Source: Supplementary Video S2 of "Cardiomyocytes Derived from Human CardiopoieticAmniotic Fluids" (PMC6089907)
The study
The authors culture human cells from mid-trimester amniotic fluid as monolayers, expose them in sequence to activin A and BMP4, then VEGF, with ascorbic acid and 5-Aza, and test whether they take on structural and functional features of heart muscle cells. Cells are analysed after 15 days of the protocol.

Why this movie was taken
It is part of the functional tests on the treated cells. Living cells are loaded with the calcium dye Fluo-4 (brighter when intracellular calcium rises) and filmed by fluorescence video imaging with a 40x water-immersion objective. The text cites this movie for recordings without an added stimulus; the bath is presumably the normal external solution, which contains 2 mM calcium. Single panel in false colour; no colour key is given, but black and purple are presumably low signal, and yellow, red and white high. The methods give acquisition at 5 frames per second; the playback speed, total real duration and scale are not stated, and no clock or scale bar is visible.

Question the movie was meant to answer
How does the intracellular calcium signal behave over time in individual unstimulated cells, and does it differ between cells?

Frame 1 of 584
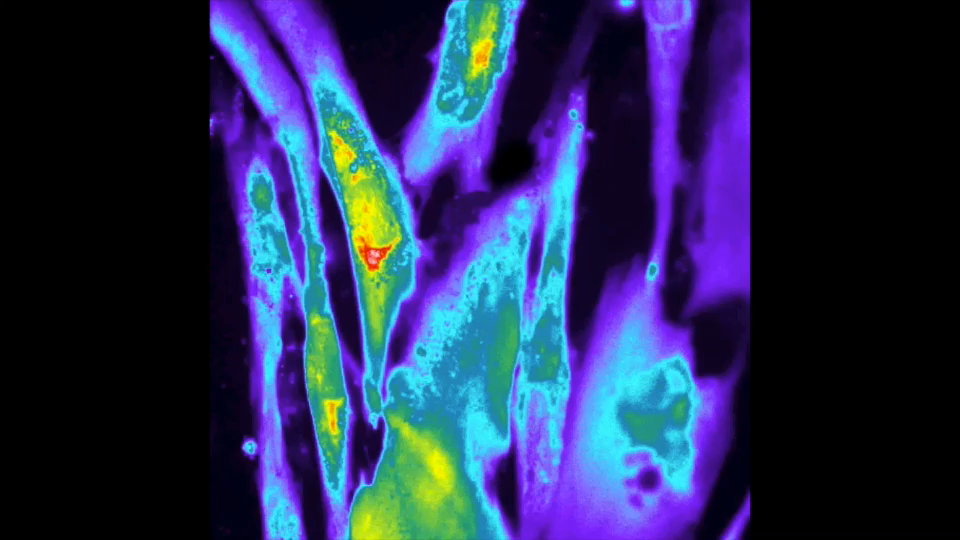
These are human amniotic fluid cells after the cardiac-directed protocol, still growing as a loose monolayer of long spindle cells and a few broad, flattened ones, several of them touching. A resting cell keeps cytosolic calcium near 100 nM by pumping it into the endoplasmic reticulum and out across the plasma membrane. Calcium rises when membrane channels open or when IP3 or ryanodine receptors release the store. In working heart muscle, depolarisation opens L-type channels and ryanodine receptors amplify the entry into a fast, cell-wide transient. In adipose-derived mesenchymal cells, slow spontaneous oscillations are instead attributed to an ATP signalling loop sustained by IP3-dependent release (PMC8533133). With no stimulus added, the recording asks whether these cells generate calcium signals themselves, and whether neighbours do so together.

At the start the cells are unequal: one spindle cell has the strongest Fluo-4 signal, peaking in a compact central region, probably beside the nucleus. The broad cell at the bottom centre and the cell at the top come next, while most other cells and the thin processes are much dimmer. The broad cell near the lower right has a modest signal around dim round inclusions, probably vacuoles that exclude dye. No cross-striations are evident. Because Fluo-4 is not ratiometric, thickness and dye loading could produce these differences, so one frame cannot show which cells, if any, are mid-transient; change over time within each cell will.

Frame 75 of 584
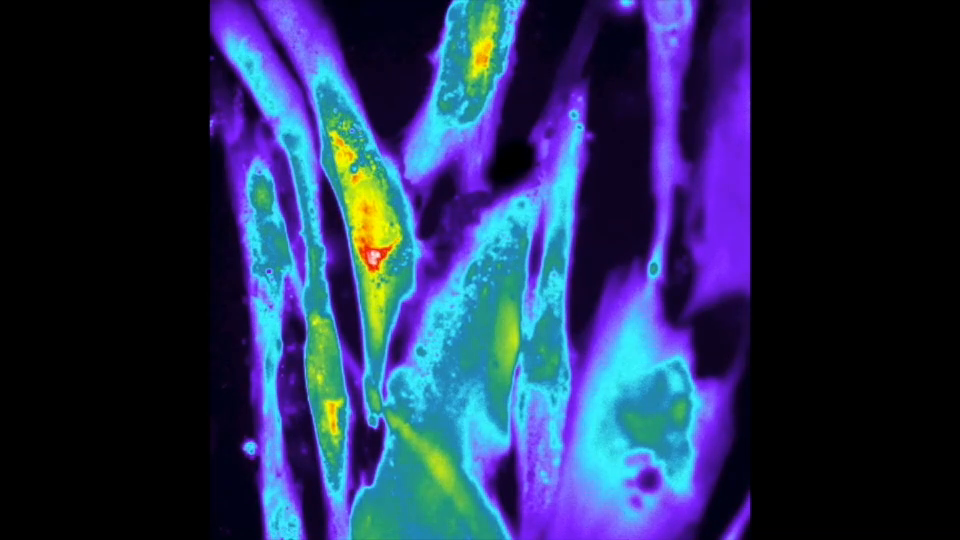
The cell at the bottom centre is clearing a calcium load while the broad cell touching it slowly gains calcium. Fluo-4 falls steadily across the whole body of the first cell, leaving a brighter ridge that is probably its thick or nuclear region, so part of its initial brightness was raised calcium. It was probably caught in the recovery phase of an earlier transient, as SERCA and plasma-membrane extrusion outpaced release and entry.

The neighbour brightens gradually, with no clear wavefront. Its cytoplasm levels off by about frame 50, while the smooth oval along one edge, probably the nucleus, is brightest near frame 75. Opposite trends in touching cells argue against bleaching or lamp drift and show that they are not synchronised. A delayed signal through gap junctions or independent IP3-driven release could each explain this. If every frame is one acquisition, the interval is about 15 s, much slower than a heartbeat-like transient.

The slender cell at upper right gives a weak, brief flash near frame 37. It appears part way along the thin process and reaches the tip two or three frames later, so not every signal in this process starts at its end. The brightest spindle cell and the vacuolated cell rise only slightly.

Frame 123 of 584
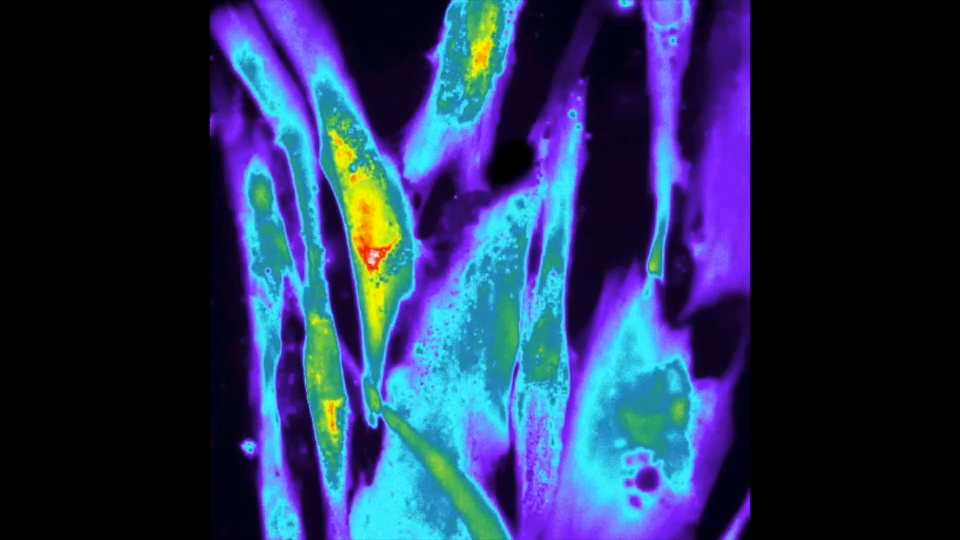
The broad central cell has now turned from gaining calcium to clearing it, so its earlier rise was a slow, self-limited transient. Fluo-4 falls throughout its cytoplasm and along its bright edge, while the bottom cell continues its own recovery. Pumping probably outpaces release in both, but they entered this phase at different times.

A new event then starts at the contact between the slender cell at upper right and the vacuolated cell. Both sides brighten weakly from about frame 108 and jump at frames 113-114: a small bead at the vacuolated cell's pointed end and the tip of the slender process rise within a frame of each other. The bead peaks first and stays local. In the slender cell, the signal peaks at the tip near frame 118 and spreads along the process into the wider part over the next one to two seconds, if every frame is one acquisition. This looks like a propagating wave, probably with released calcium triggering neighbouring IP3 or ryanodine receptors. Near-simultaneous starts fit passage through gap junctions, released ATP or a pull on the contact; the order alone cannot choose.

At frame 122 the broad cell at the right edge also flashes weakly, in one spot near the slender process, which could be a response to the same signal or chance. The bottom cell's ridge now stands out sharply while the surrounding sheet dims, suggesting an overlapping slender cell rather than a thick region as I proposed earlier.

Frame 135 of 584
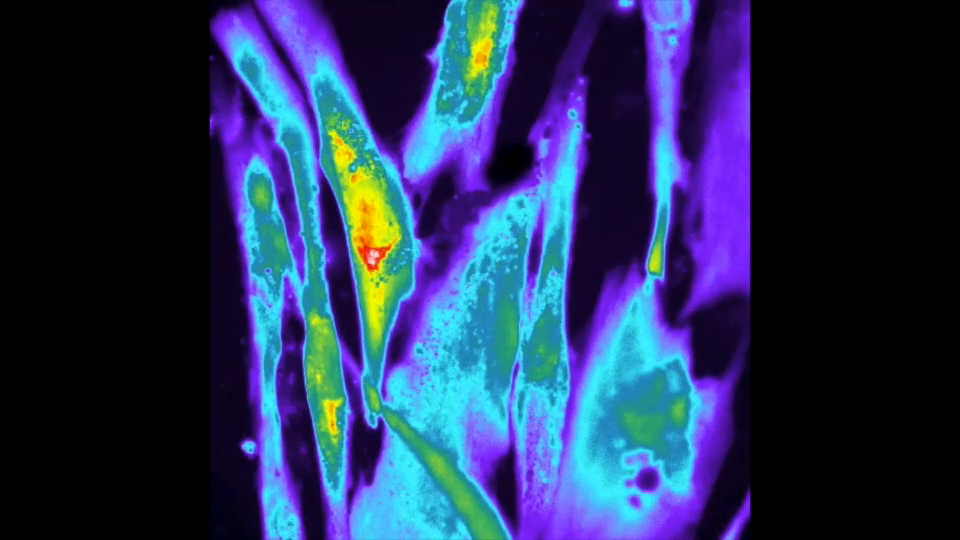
The slender cell fires its process tip a second time, so this site releases or admits calcium repeatedly. The first rise peaks near frame 118 and loses only about half of its height by frame 128. Fluo-4 then jumps again within about three frames, peaks slightly higher at frame 133, and spreads up the process, with a small further rise in the wider part of the cell. If every frame is one acquisition, the rise takes about 0.6 s and the two peaks are about 3 s apart. The fast rise and slower clearance fit a regenerative burst from local stores, or brief channel opening, followed by pumping.

The bead at the vacuolated cell's pointed end brightens again about one frame before the slender tip, and a weaker rise then enters its upper cytoplasm. Both sides have now fired together twice, which makes chance less likely and a link at the contact more likely. The vacuolated cell may even lead, through gap junctions, released ATP or a shared mechanical trigger. The central and bottom cells keep slowly clearing calcium, so the activity remains confined to this contact.

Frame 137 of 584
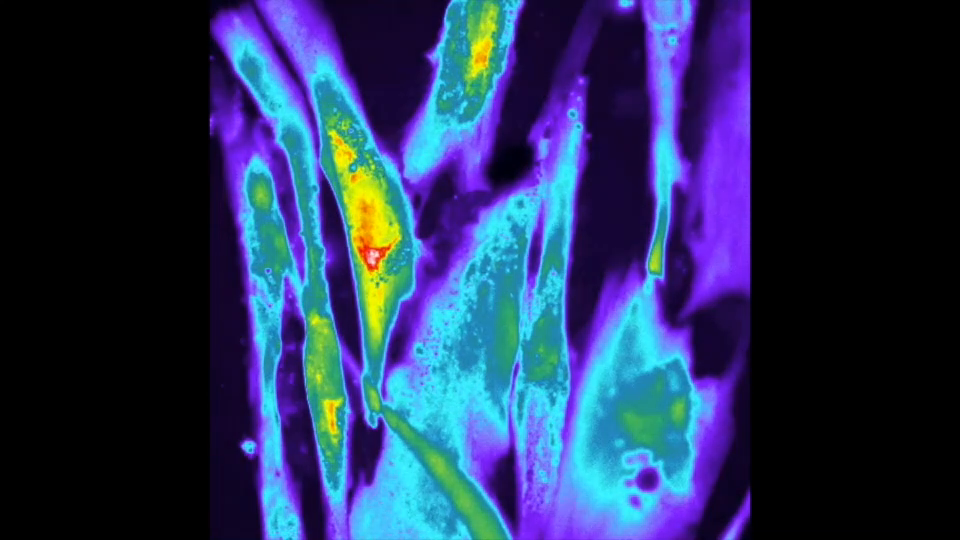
The slender cell's process tip has passed its second peak and begins to clear calcium, while the signal it launched is still travelling toward the wider part of the cell. Fluo-4 at the tip has fallen a little from its peak at frame 133, yet the process above it and the wider part beyond continue to brighten. Clearance at the origin with a rise further along is what a spreading wave should show: calcium diffuses or triggers new release ahead while pumps and exchangers already empty the tip. The tip has little volume and much membrane, which would favour sharp rises and rapid clearance.

The whole field, including the empty gaps between cells, also brightens slightly over these frames. The faint gain in the vacuolated cell is no larger than this general shift, so it is not evidence that calcium is still rising there. Its pointed end is already falling. No other cell changes on its own, so the event remains confined to the slender cell and its contact.

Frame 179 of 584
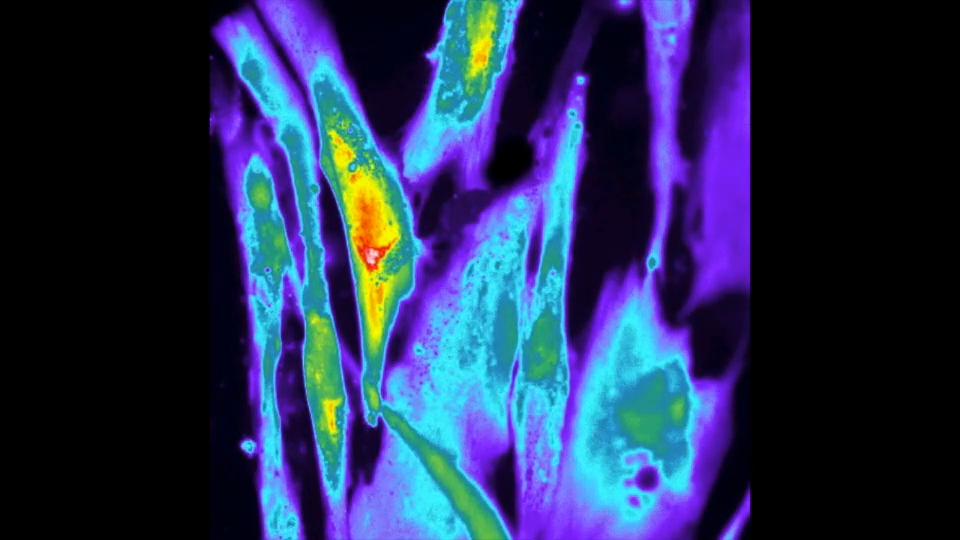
The slender cell is ending its two-burst episode and returning toward rest, with pumps and exchangers now removing calcium faster than it enters or is released. Fluo-4 drops steeply at the process tip at first, then more slowly, and the process and wider part of the cell dim too. A small bulb at the contact clears last, perhaps because residual leak persists there or dye and organelles are concentrated in it. No third burst is evident over these 42 frames (about 8 s if each is one acquisition), so the tip has fired a short pair rather than a steady rhythm, unlike a regular pacemaker.

The vacuolated cell fades slightly, first at its pointed end, so its response stayed weak and did not become a cell-wide transient. The central cell and the sheet at the bottom continue their slow clearance while the overlying ridge barely changes, supporting a separate slender cell. The brightest spindle cell rises slightly, so clearance is not shared by all cells.

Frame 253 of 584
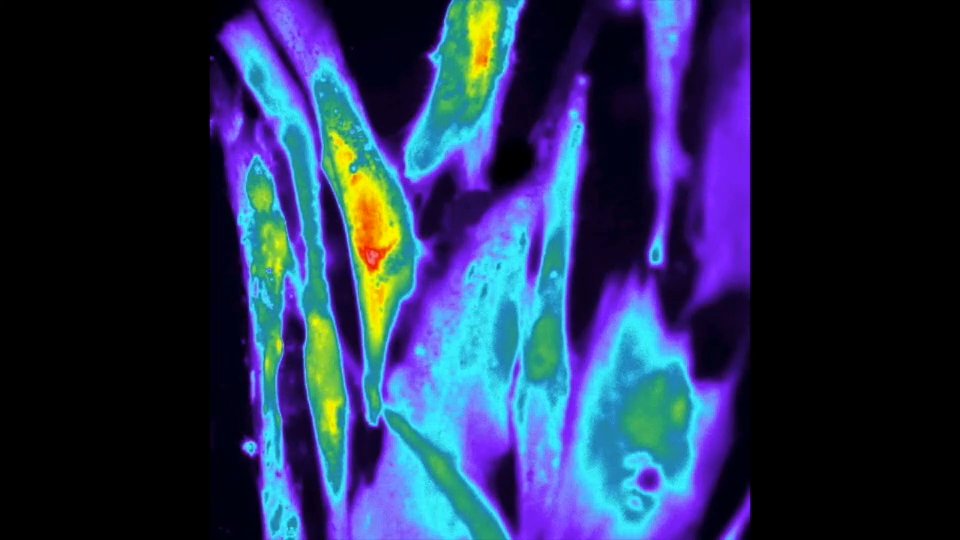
The slender cell loses its visible contact with the vacuolated cell. The thin bridge fades from about frame 183, a dark gap begins to open near frame 208 and is clear by about frame 225, and the process tip rounds into a teardrop-shaped bulb. This looks like a tip releasing its attachment and recoiling. The gap opens roughly 15-20 s after the two bursts, if each frame is one acquisition. Calcium may have weakened adhesion through calpain or raised myosin tension, or growing tension may have opened stretch-activated channels and caused the bursts. In mesenchymal stem cells, sustained pulling does start calcium signals that need stretch-activated entry and actomyosin contractility (PMC4203723). The bulb's persistent Fluo-4 is therefore probably at least partly cytoplasm gathering in the tip, rather than the calcium leak I suggested. The tip and lower process brighten weakly around frames 181-190, as the bridge fails, but neither cell fires another full burst.

Elsewhere, the upper cell gains signal steadily from about frame 180, most clearly in its lower lobe, and the far-left cell brightens in patches. The vacuolated cell climbs slowly through its lower cytoplasm. The brightest spindle cell peaks near frame 225 and then eases, and the slender ridge cell at the bottom dims slightly. These suggest slow, unsynchronised calcium shifts. Fine granules blur in several cells, so focus drift contributes, although blur would tend to fill the new gap rather than open it.

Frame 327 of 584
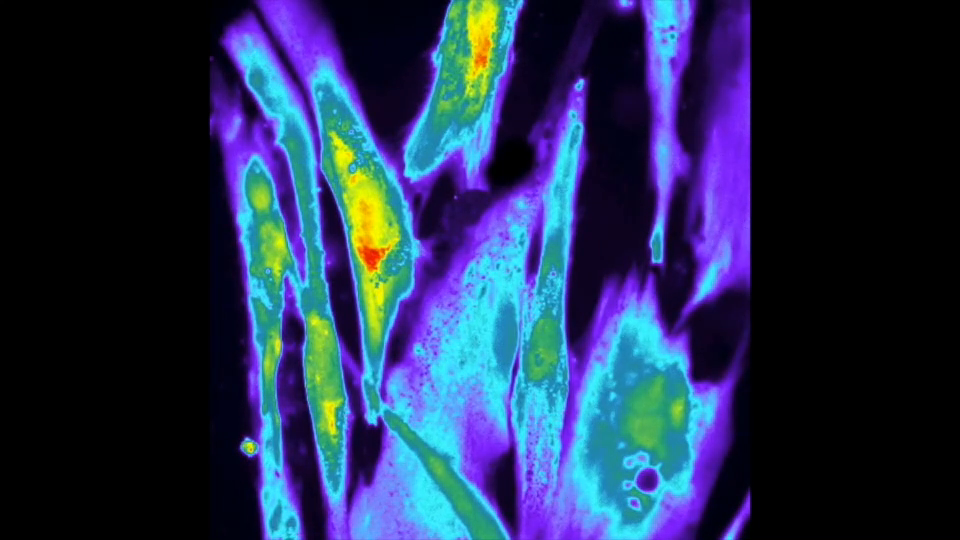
A third cell now starts a stronger local calcium event: the broad, dim cell at the right edge, which until now had shown only a weak spot flash during the slender cell's bursts. Fluo-4 is only faintly raised in its tapered end at frame 315. By about frame 325 (2 s later, if each frame is one acquisition) the signal there has reached a first peak, with weaker streaks extending into the body. The rise begins at the tapered end and spreads inward, as in the slender cell, where a thin process with little volume lets modest entry or store release raise calcium steeply. The end points at the vacuolated cell, which continues its slow, gradual gain without a matching surge, so the trigger could be local, mechanical or a diffusible signal such as ATP.

The brightest spindle cell loses signal through its centre and lower taper, continuing a decline that began before the focus moved, so calcium is probably falling there. Granules sharpen in several cells from about frame 290, so focus has shifted, and the brightening of the slender cell's bulb is not a secure calcium change. No clear bridge to the vacuolated cell reappears with the sharper focus, which supports real detachment.

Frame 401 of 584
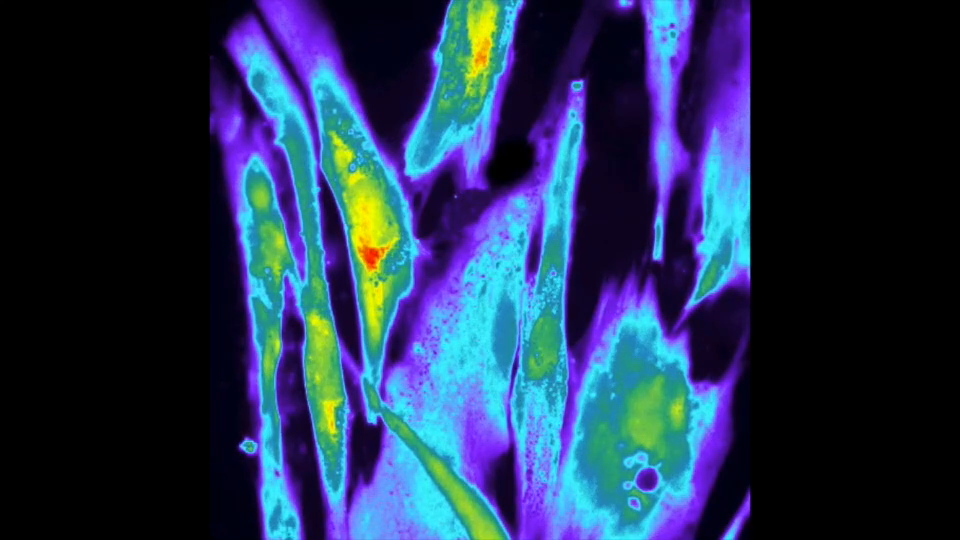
The cell at the right edge adds a second, larger calcium rise on top of the first, and this time the signal spreads well into the body. The first rise sags only a little, keeping most of its height at the tapered end at frame 352, so the cell had not returned to rest. Fluo-4 begins to climb again there by about frame 360, is much stronger at frame 376, and then extends into the adjoining body, still rising at frame 401. A small first release followed by a larger one resembles the slender cell's pair and could mean the first primed IP3 or ryanodine receptors. This second rise has lasted about 8 s so far, if each frame is one acquisition, so continued entry or release is probably outpacing the pumps. It is unlike a brief heartbeat-type transient. The far part of the body gains only slightly, as expected if the signal weakens with distance from the tapered end.

The slender ridge cell at the bottom brightens gradually along its length, and the vacuolated cell gains slightly in its central region and lower cytoplasm. The slender cell's detached bulb thins and dims. These differing trends again show no common rhythm.

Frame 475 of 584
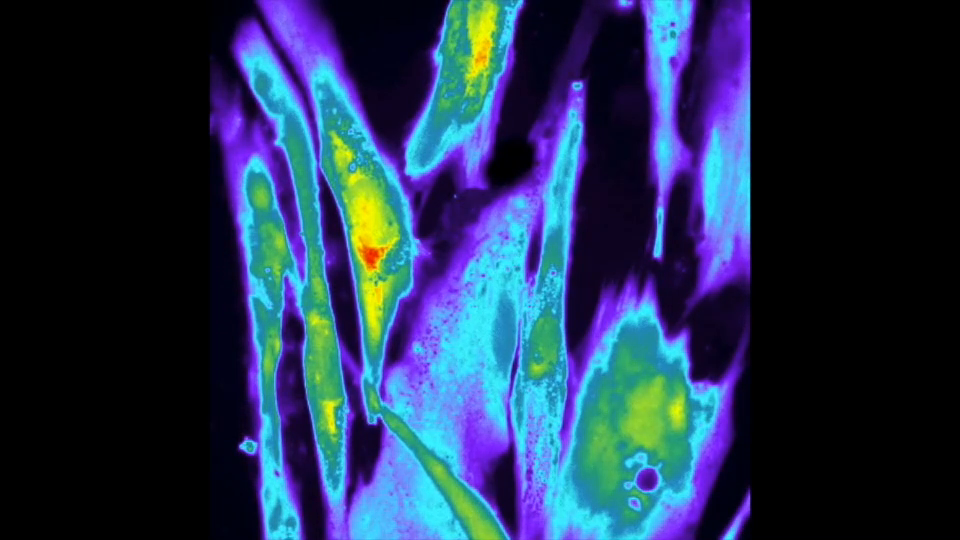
The cell at the right edge ends its long calcium event at the tapered end, where it began, while its body is still clearing. Fluo-4 climbs at the tapered end until about frame 438, then loses nearly half of its rise by frame 450 and is near its quiet level by frame 475. The body peaks later, around frame 445, and its far part later again, so the signal is still moving outward as the origin recovers. At frame 475 the body keeps about half or more of its rise. If each frame is one acquisition, the second rise lasted about 17 s before the collapse, and most of the tip's decline took about 4-5 s. Release or entry probably stopped at the tip first, letting SERCA and membrane extrusion clear its small volume, while spreading calcium or regenerative store release kept the body raised for longer.

From about frame 445, as this cell peaks, two neighbours brighten: the vacuolated cell's slow rise steepens throughout its cytoplasm, and the slender cell gains signal in its wider part. Neither shows a wavefront at the facing edge. Released ATP or weak coupling could cause delayed responses in nearby cells, but coincidence is possible with so few events. The far-left cell shows a short local rise in its lower process near frame 440. Most other cells drift only slightly, without a shared beat.

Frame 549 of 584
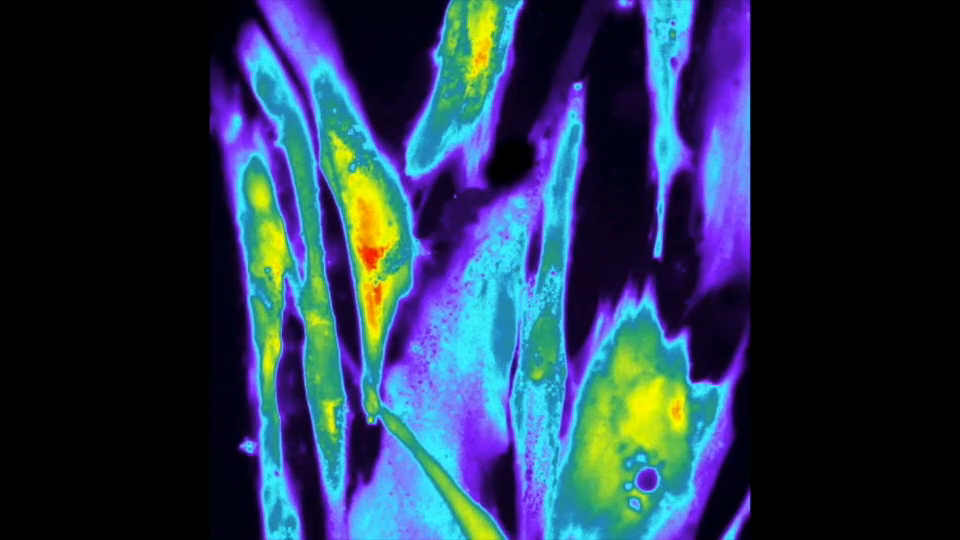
The vacuolated cell is now in a slow, cell-wide calcium rise, still climbing about 15 s after its right-edge neighbour's tip went quiet, if each frame is one acquisition. Fluo-4 increases steadily through almost the whole cytoplasm. The central region, probably nuclear and perinuclear, and the patch beside it were already strongest and remain so, with no wavefront. Weak IP3-driven release or store-operated entry slightly outpacing the pumps could produce such a ramp.

The slender cell at upper right, detached from it, brightens along its whole wider part until about frame 520 and then stays raised. This gradual, cell-wide gain is unlike its two earlier tip bursts. The right-edge cell settles with its body still somewhat above its original level. Raised signal in all three neighbours fits a diffusible signal such as ATP, though none was measured and independent release is also possible.

The brightest spindle cell also gains calcium, mostly in its centre and lower taper, peaking near frame 545, and the far-left cell brightens along its upper body. The left spindle cell between them and the upper cell hold nearly steady. The ridge cell at the bottom narrows along its middle while its lower part brightens, so cytoplasm may be shifting or the cell contracting as well as gaining calcium. No cell shows a beat-like transient.

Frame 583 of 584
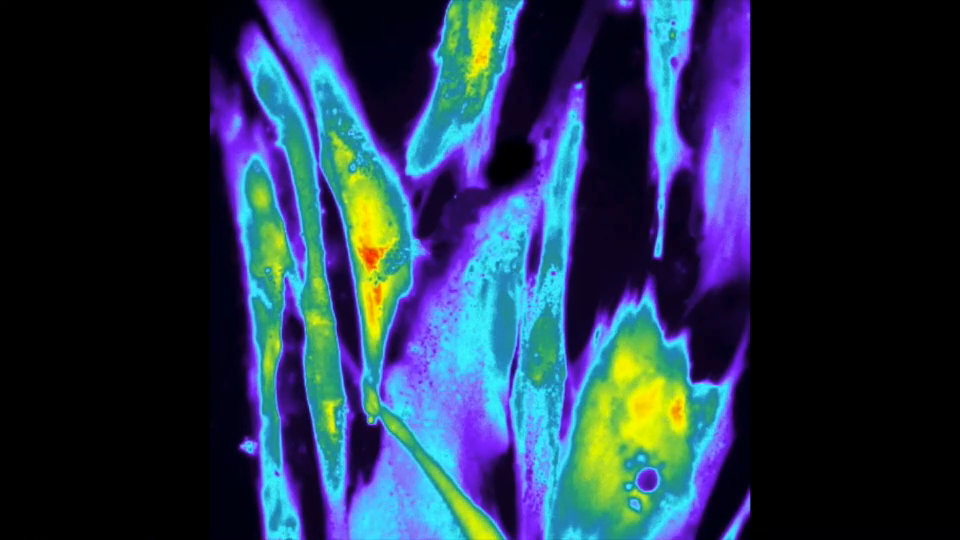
The vacuolated cell is still raised and gaining calcium at the end of the recording, but more slowly, while the brightest spindle cell and the far-left cell have turned to clearing theirs. In the vacuolated cell, Fluo-4 climbs in the central region, probably nuclear and perinuclear, and in a patch toward its pointed end, but the rise flattens over the last frames, with no wavefront. Slow store release or store-operated entry is probably coming into balance with the pumps. The other two cells dim over the same 34 frames (about 7 s if each is one acquisition), the spindle cell mainly above its brightest spot and the far-left cell along its upper body. For the spindle cell this ends a second slow rise about 64 s after its first peak, which may be a slow oscillation, although two peaks cannot establish a period.

This parting of trends weakens a signal shared across the field, although the slender cell beside the vacuolated one also stays raised. The ridge cell at the bottom still brightens at its lower end. Over the whole movie, unstimulated cells show either slow rises and falls or brief local bursts, mostly at different times, with no common beat. That fits largely independent calcium handling with some local interaction, but cannot identify the channels or stores responsible.

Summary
Treated amniotic fluid cells keep cytosolic calcium low by pumping it into stores and out of the cell; the signal rises when release or entry outpaces removal. Times assume 5 frames per second with every frame one acquisition, about 117 s in all.

The bottom cell began high and cleared its load over about 38 s, while the central cell it touched rose for about 10-15 s, then fell. At about 24 and 27 s, the slender cell fired two bursts at its process tip. A bead at the vacuolated cell's pointed end, across the contact, rose within a frame of each. The bridge between them faded, and a clear gap was present by about 45 s. The right-edge cell then rose in two steps from its tapered end, a small one from 63 s and a larger one from about 72 s that entered its body; the tip was quiet by 95 s but the body stayed raised. As it peaked, the vacuolated cell's slow climb steepened and the slender cell brightened along its wider part; both stayed raised to the end. The brightest spindle cell rose and fell twice, slowly, about 64 s apart. Focus shifts and one brief brightening of the whole field limit interpretation of small changes. Local store release is probable, but the sources were not tested.

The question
Unstimulated cells do show calcium changes, and these differ between cells. One cell cleared a high signal (frames 1-190), one rose and then fell (1-275), one fired two bursts (113-160), one rose in two steps (314-475), one ramped upward throughout (fastest at 445-549), one showed two slow rises (peaks near 225 and 545), and others drifted. No common rhythm or regular, beat-like, cell-wide transient appeared.

The movie answers clearly that the behaviour varies, but only partly how each cell behaves: two minutes is too short to establish periodicity, and Fluo-4 brightness does not give absolute calcium. It cannot show whether the activity is cardiac or due to the treatment, because it contains no untreated cells. Slow spontaneous oscillations also occur in undifferentiated adipose-derived mesenchymal cells (PMC8533133).

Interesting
1. The two sides of one contact fire together twice, the vacuolated cell's side no later than the slender cell's. Gap junctions, released ATP or a pull on the contact could link them. The timing is fairly sure, the mechanism open. Faster imaging with gap-junction blockers, ATP breakdown or receptor block would test this. The later rises in cells around the right-edge event could use the same route, or be coincidence.

2. The slender cell separates from its neighbour about 15-20 s after its bursts. Calcium may weaken adhesion or raise myosin tension, or tension may open stretch-activated channels; in mesenchymal stem cells, sustained pulling starts calcium signals at the pulled site (PMC4203723). Separation is fairly sure, causation is not. Calcium chelation, myosin inhibition and pulling the process with a micropipette would distinguish these.

3. The vacuolated cell gains signal while its margin becomes jagged, the ridge cell narrows as its lower part brightens, and the upper-left cell's process end shifts inward. Slow contraction could link calcium and shape, but light stress, focus or a brighter signal revealing existing edges could also explain it. I am unsure. Ratiometric calcium imaging with a membrane marker, at several light doses and with myosin inhibited, would test this.

